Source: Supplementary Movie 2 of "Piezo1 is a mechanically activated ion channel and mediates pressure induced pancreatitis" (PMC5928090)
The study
The authors ask whether mouse pancreatic acinar cells have a mechanically activated ion channel, Piezo1, and whether it plays a part in the response of the pancreas to pressure. They use drugs acting on the channel and acinar-cell-specific deletion of its gene.

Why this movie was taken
It is one of three live calcium recordings of isolated acini. Here wild-type (WT) acini on a glass coverslip are loaded with the calcium indicator Calcium 6-QF (green, brighter when intracellular calcium rises). They were given GsMTx4 (2.5 µM), a spider peptide that acts on mechanosensitive cation channels, 2 min before recording. Yoda1 (25 µM), a small-molecule Piezo1 agonist, is added about 30 s after the start, according to the methods. Single panel; ×20 objective, room temperature, buffer with 2 mM calcium. Images were recorded every 400 ms for 3 min; the printed clock runs from 00:00 to 03:00 (min:s). The meaning of the small green bar is not stated.

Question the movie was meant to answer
What does intracellular calcium do over time in GsMTx4-pretreated WT acini exposed to Yoda1?

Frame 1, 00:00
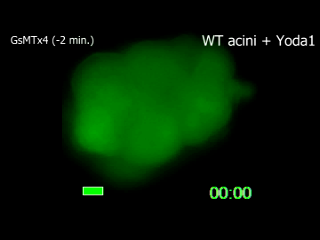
The cells here form a pancreatic acinus, a cluster of pyramidal secretory cells that store digestive enzymes in zymogen granules facing a shared lumen. Normally, acetylcholine or cholecystokinin triggers IP3-driven calcium release from the ER, often starting at the apical pole, and brief rises drive granule exocytosis. Pumps then restore the low resting level. In other work, large, sustained rises are linked to premature enzyme activation and cell injury, so a pressure-gated calcium entry route could matter in pancreatitis.

Piezo1 would be such a route: a plasma-membrane cation channel opened by membrane tension, letting in calcium from the 2 mM outside. Yoda1 favours its open state without an applied push, while GsMTx4 is thought to act through the lipid around the channel, making it harder to open. The experiment asks whether that pretreatment blunts Yoda1's effect.

Yoda1 is not yet due, so the acinus is presumably at its GsMTx4-treated baseline: all its lobes show dim Calcium 6-QF signal. One peripheral cell or small group is brighter, which could mean higher resting calcium, but more dye or thicker tissue would look the same with this single-wavelength indicator. Cell borders and the lumen are not resolved, so apical and basal calcium cannot be separated. Each region's later change from this baseline will be the informative measure.

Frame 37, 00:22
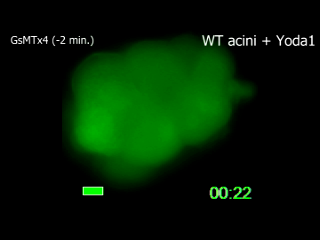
The acinus is already faintly active before Yoda1: single lobes give brief calcium rises on top of a slow cluster-wide creep. At 00:04 the lobe beside the bright peripheral group gains about 6% within 3 s and loses the excess by about 00:09, while the rest of the cluster does not follow. From 00:20 a dim lobe at the cluster's edge, next to both, brightens by a similar amount. Such small, lobe-confined rises are probably spontaneous IP3-type release from the ER, cleared by SERCA and plasma-membrane pumps. No wave crosses the cluster, unlike a strong secretagogue response.

The creep lifts Calcium 6-QF signal by about 8% on average over 22 s, and more in the peripheral group than on the far side. It could be a small calcium gain after handling, but continued dye cleavage by esterases or lamp drift would also lift all lobes together. Because both behaviours precede Yoda1, neither should be credited to Piezo1 activation, and a Yoda1 response must exceed them.

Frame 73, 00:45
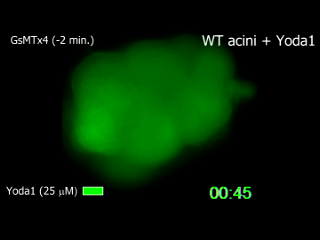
The acinus has now had Yoda1 for roughly 16 s, since the label appears around 00:28, and its cells show no prompt calcium response to it. The slow creep continues to about 00:37, no faster than before the addition, and then every lobe loses Calcium 6-QF signal together, by 2-3% on average at 00:45. The neighbouring lobe and the dim marginal lobe add only small bumps around 00:31-00:37, no larger than those before Yoda1.

If many Piezo1 channels were opening, calcium entering from the 2 mM outside should outrun the pumps and brighten the responding cells. The lack of a step fits GsMTx4 keeping the channels hard to open, or letting in so little that SERCA and plasma-membrane pumps clear it. A fall shared this evenly is more likely focus, lamp or bath disturbance from the addition than calcium removal starting in all cells at once. It is also early: Yoda1 may still be mixing and partitioning into the membranes, and this movie alone cannot separate block from delay.

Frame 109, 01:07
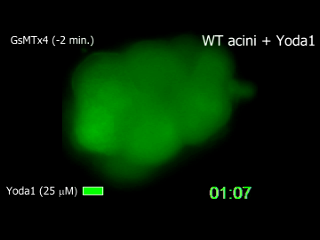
The acinus ends this interval at about the same mean calcium signal as at 00:45, some 40 s after Yoda1, but individual lobes are not silent. The shared fall in Calcium 6-QF signal bottoms near 00:53 and then recovers. The dim marginal lobe brightens by 4-6% at 00:47 and again at 00:56, each time over 2-3 s and then fading, and the lobe beside the bright group starts its own rise around 01:05. Each rise stays within one lobe.

These resemble the rises seen before Yoda1, so they are probably small spontaneous releases from the ER, quickly pumped back, rather than a new entry route. They also show that some cells in this acinus can raise their dye signal, although only weakly. A simple mixing delay is now less likely, though slow partitioning of Yoda1 into a thick cluster remains possible. The absence of a sustained step fits GsMTx4 keeping Piezo1 mostly closed; few functional channels would look the same. The cluster also keeps its outline, with no visible swelling or blebbing.

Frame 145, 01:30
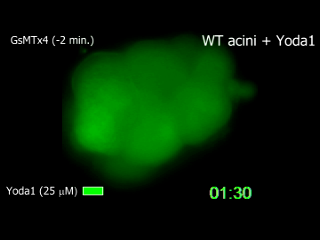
The acinus still shows no large calcium response about a minute after Yoda1, but its small local rises continue and now involve more cells. The lobe beside the bright group peaks near 01:09 and fades over about 10 s, the dim marginal lobe flashes at 01:21, and the neighbouring lobe rises again by about 7% between 01:25 and 01:29. That last rise is joined within 2-3 s by cells nearer the cluster's centre and toward the far side. The peripheral group only climbs slowly, by about 3-4%.

Repeated rises of a few per cent that fall within seconds suggest ER release followed by SERCA and plasma-membrane pumping, not steady channel entry. Near-simultaneous neighbours could be coupled through gap junctions, known from other work to link acinar cells, or could fire independently. The pattern argues against a large, sustained Piezo1 current and probably means GsMTx4 still offsets much of Yoda1's push, although slow access or few channels remain possible. GsMTx4 also acts on other mechanosensitive cation channels, so quiet cells alone do not identify its target.

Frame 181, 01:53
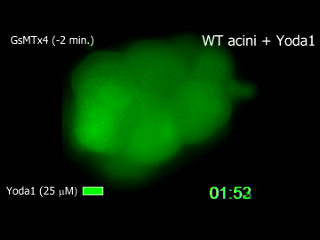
The acinus becomes more active about 75-85 s after Yoda1: brief local rises recur in more lobes, and a faster climb begins across the cluster. Cells at the far side and at the central edge of the neighbouring lobe peak around 01:34 and then fade; the central edge rises again near 01:40. Between 01:45 and 01:50 the dim marginal lobe and the neighbouring lobe brighten together by about 9%, the largest local Calcium 6-QF rise so far, and most of that gain holds to 01:53. The peripheral group climbs smoothly over the same time, while the distant lobes gain less.

The lobe-shaped, separately timed rises are probably real calcium signals, since focus or lamp change would not pick out one lobe after another. They could be spontaneous IP3-type release, helped by coupling between neighbours or by a little Piezo1 entry escaping GsMTx4. The smooth climb is shared by all lobes, so optical drift could contribute to it. Pumps probably still contain most of the entry, and a blunted response remains plausible.

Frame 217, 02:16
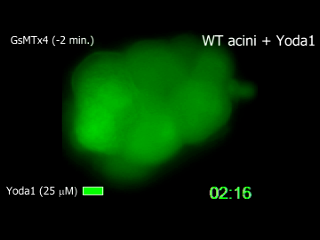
The acinus raises its calcium signal across the whole cluster until about 02:00, then settles on a higher plateau with small local oscillations, now about 105 s after Yoda1. Calcium 6-QF gains roughly 6% on average from 01:53 to 02:16, in the peripheral group, the neighbouring lobe and the distant lobes alike. On this rise the neighbouring lobe peaks near 01:50, 02:00, 02:09 and 02:16, about every 9 s, and its central edge gains about 6% to peak at 02:08 and falls back by 02:12.

Repeated rise and decay in one place is what alternating ER release and SERCA uptake would give, so these are probably weak calcium oscillations. The shared gain was briefly almost twice as steep as the creep before Yoda1; it could reflect modest entry, perhaps through Piezo1 escaping GsMTx4, but lamp or focus drift would also affect all lobes. The plateau suggests that entry or leak is again nearly matched by pumping. It does not look like overload building up, and no regenerative wave sweeps through the coupled neighbours.

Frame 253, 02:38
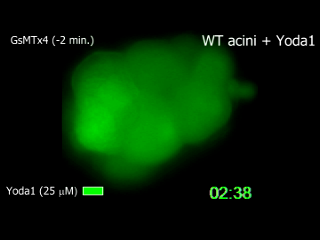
Calcium in the acinus rises and falls in separate lobes about 130 s after Yoda1, while the bright peripheral group and the neighbouring lobe stay nearly level. The dim marginal lobe gains about 14% to peak at 02:29 and then loses most of that by 02:38. The lobe on the far side from the bright group also edges up to a peak at 02:29, then dims by about 11%, and the upper cells beside it dim by less.

Because the peripheral group does not dim with them, bleaching or lamp drift is a poor explanation; the marginal and far lobes are probably lowering calcium after a small rise, with SERCA and plasma-membrane pumps overtaking release or entry. Their falls begin together although the two lobes lie apart, so a shared signal is possible, but the movie does not show one travelling between them. A rise that is cleared within about 10 s is not what steadily growing Piezo1 entry would give. GsMTx4 restraint therefore remains plausible, but unproven without a positive control in this acinus.

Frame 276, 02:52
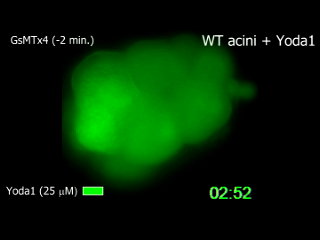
A new local calcium rise appears in the acinus about 135 s after Yoda1, in upper cells that had been mostly quiet. Between 02:40 and 02:45 this lobe brightens by more than 10%, with a sharp edge against its neighbours, and it has largely faded by 02:49. A smaller patch at the outer rim behind it rises next, around 02:51. The bright peripheral group leaves its plateau at about 02:41 and climbs by 7-8% to 02:52, including the part nearest the cluster's centre. The neighbouring lobe gains little, and the far lobe partly recovers.

The upper lobe's rise and decay within 10 s fits ER release followed by SERCA and plasma-membrane pumping; the rim cells may have been recruited through gap junctions or fired on their own. The peripheral climb is smooth and lasting, so it could be a little entry beyond what the pumps remove, perhaps residual Piezo1 opening, or renewed optical drift. These responses remain small and unsynchronised, which fits a blunted Yoda1 effect under GsMTx4; showing that GsMTx4 caused it needs untreated and Piezo1-deleted acini.

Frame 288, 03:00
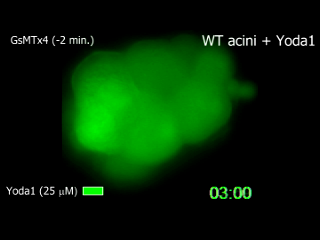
The acinus ends the recording with calcium signal still rising, about 150 s after Yoda1. Cells at the upper part of the far side brighten by up to about 16% between 02:52 and 02:57 and then begin to fade, while the rest of the far lobe next to them brightens over the following seconds. The bright peripheral group and the neighbouring lobe also edge higher. A rise that moves into adjoining cells over about 4 s could be passed through gap junctions, although two cells releasing ER calcium one after the other would look alike.

Over the whole movie Calcium 6-QF signal gained about 38% on average: about 50% in the peripheral group, 35% in the neighbouring lobe and 25% in the distant lobes. Part of this began before Yoda1 and may be optical. On top of it came repeated small, brief rises in single lobes, but no abrupt cluster-wide response and no lasting large elevation. Any Piezo1 entry was probably modest, as expected if GsMTx4 kept the channels hard to open. With no final stimulus to show how strongly these cells could respond, untreated WT acini remain the key comparison.

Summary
Pancreatic acinar cells keep resting calcium low with SERCA and plasma-membrane pumps. Piezo1, if opened, would let calcium in from the 2 mM outside; Yoda1 favours opening, and GsMTx4 is thought to oppose it. In this movie the acinus began dim and uneven. Before Yoda1 its Calcium 6-QF signal was already creeping up, and two lobes gave brief rises of about 6% (00:04 and 00:20-00:24). After Yoda1 appeared, around 00:28, no cell stepped up promptly; instead all lobes dipped together between 00:37 and 00:53. Small rises lasting seconds then recurred in separate lobes, roughly every 9 s in the neighbouring lobe between 01:50 and 02:16, and late ones reached the far, upper and far-upper cells (02:29, 02:45, 02:57). Beneath them the whole cluster climbed, fastest from 01:45 to 02:00 and again after 02:40, ending about 38% above its start (peripheral group 50%, distant lobes about 25%). Entry, leak or ER release probably slightly exceeded pumping at times, although dye, lamp or focus drift could feed the shared climb. No cluster-wide spike or visible swelling appeared.

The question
In these GsMTx4-treated WT acini, calcium rises slowly and unevenly with small, brief, lobe-confined rises, and without an abrupt or cluster-wide response to Yoda1. The frames at 00:45 and 01:07 show no prompt response; those from 01:45 to 03:00 show the later gain. The companion movies help. Without GsMTx4, one lobe of the WT acinus is already about 30% up by 00:45, the cluster later peaks about 80% above its pre-Yoda1 level with some regions doubling or more, and part of the image saturates; here the cluster reaches only about 30% above its own pre-Yoda1 mean. The Piezo1-deleted acinus loses signal slowly and ends about 24% lower, after late rises in a few cells. The order fits GsMTx4 blunting, but not abolishing, the Yoda1 response. Elsewhere GsMTx4 inhibits Piezo1 with a Ki near 250 nM (PMC6155315), so 2.5 µM is a reasonable dose. Each condition is one cluster with unknown display scaling, and no final stimulus shows these cells' full range.

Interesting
First, single lobes fire small, repeated rises, beginning before Yoda1. I am confident of them, because they are lobe-shaped and recur in the same place, and fairly confident they are calcium. They probably reflect spontaneous ER release; the Piezo1-deleted acinus also gives late rises in a few cells, one close to 50%, so such events need not require Piezo1. Blocking IP3 receptors, and separately removing external calcium, would test this.

Second, the cluster-wide climb began before Yoda1, then steepened around 01:45 to almost twice its earlier rate. Residual Piezo1 entry, GsMTx4 losing ground, or TRPV4 opening downstream of Piezo1, as reported in pressurised acinar cells (described in PMC7948745), could contribute. So could drift, though the falling signal in the deleted acinus shows that upward drift is not inevitable. My confidence in a calcium cause is moderate at best. Ratiometric imaging with vehicle and GsMTx4-only controls would separate these.

Third, some rises involve adjoining cells seconds apart (01:25-01:29, 02:52-03:00). Gap-junction spread is possible, but blur hides cell borders and independent firing would look similar; my confidence is low. Confocal imaging with gap-junction block could decide.

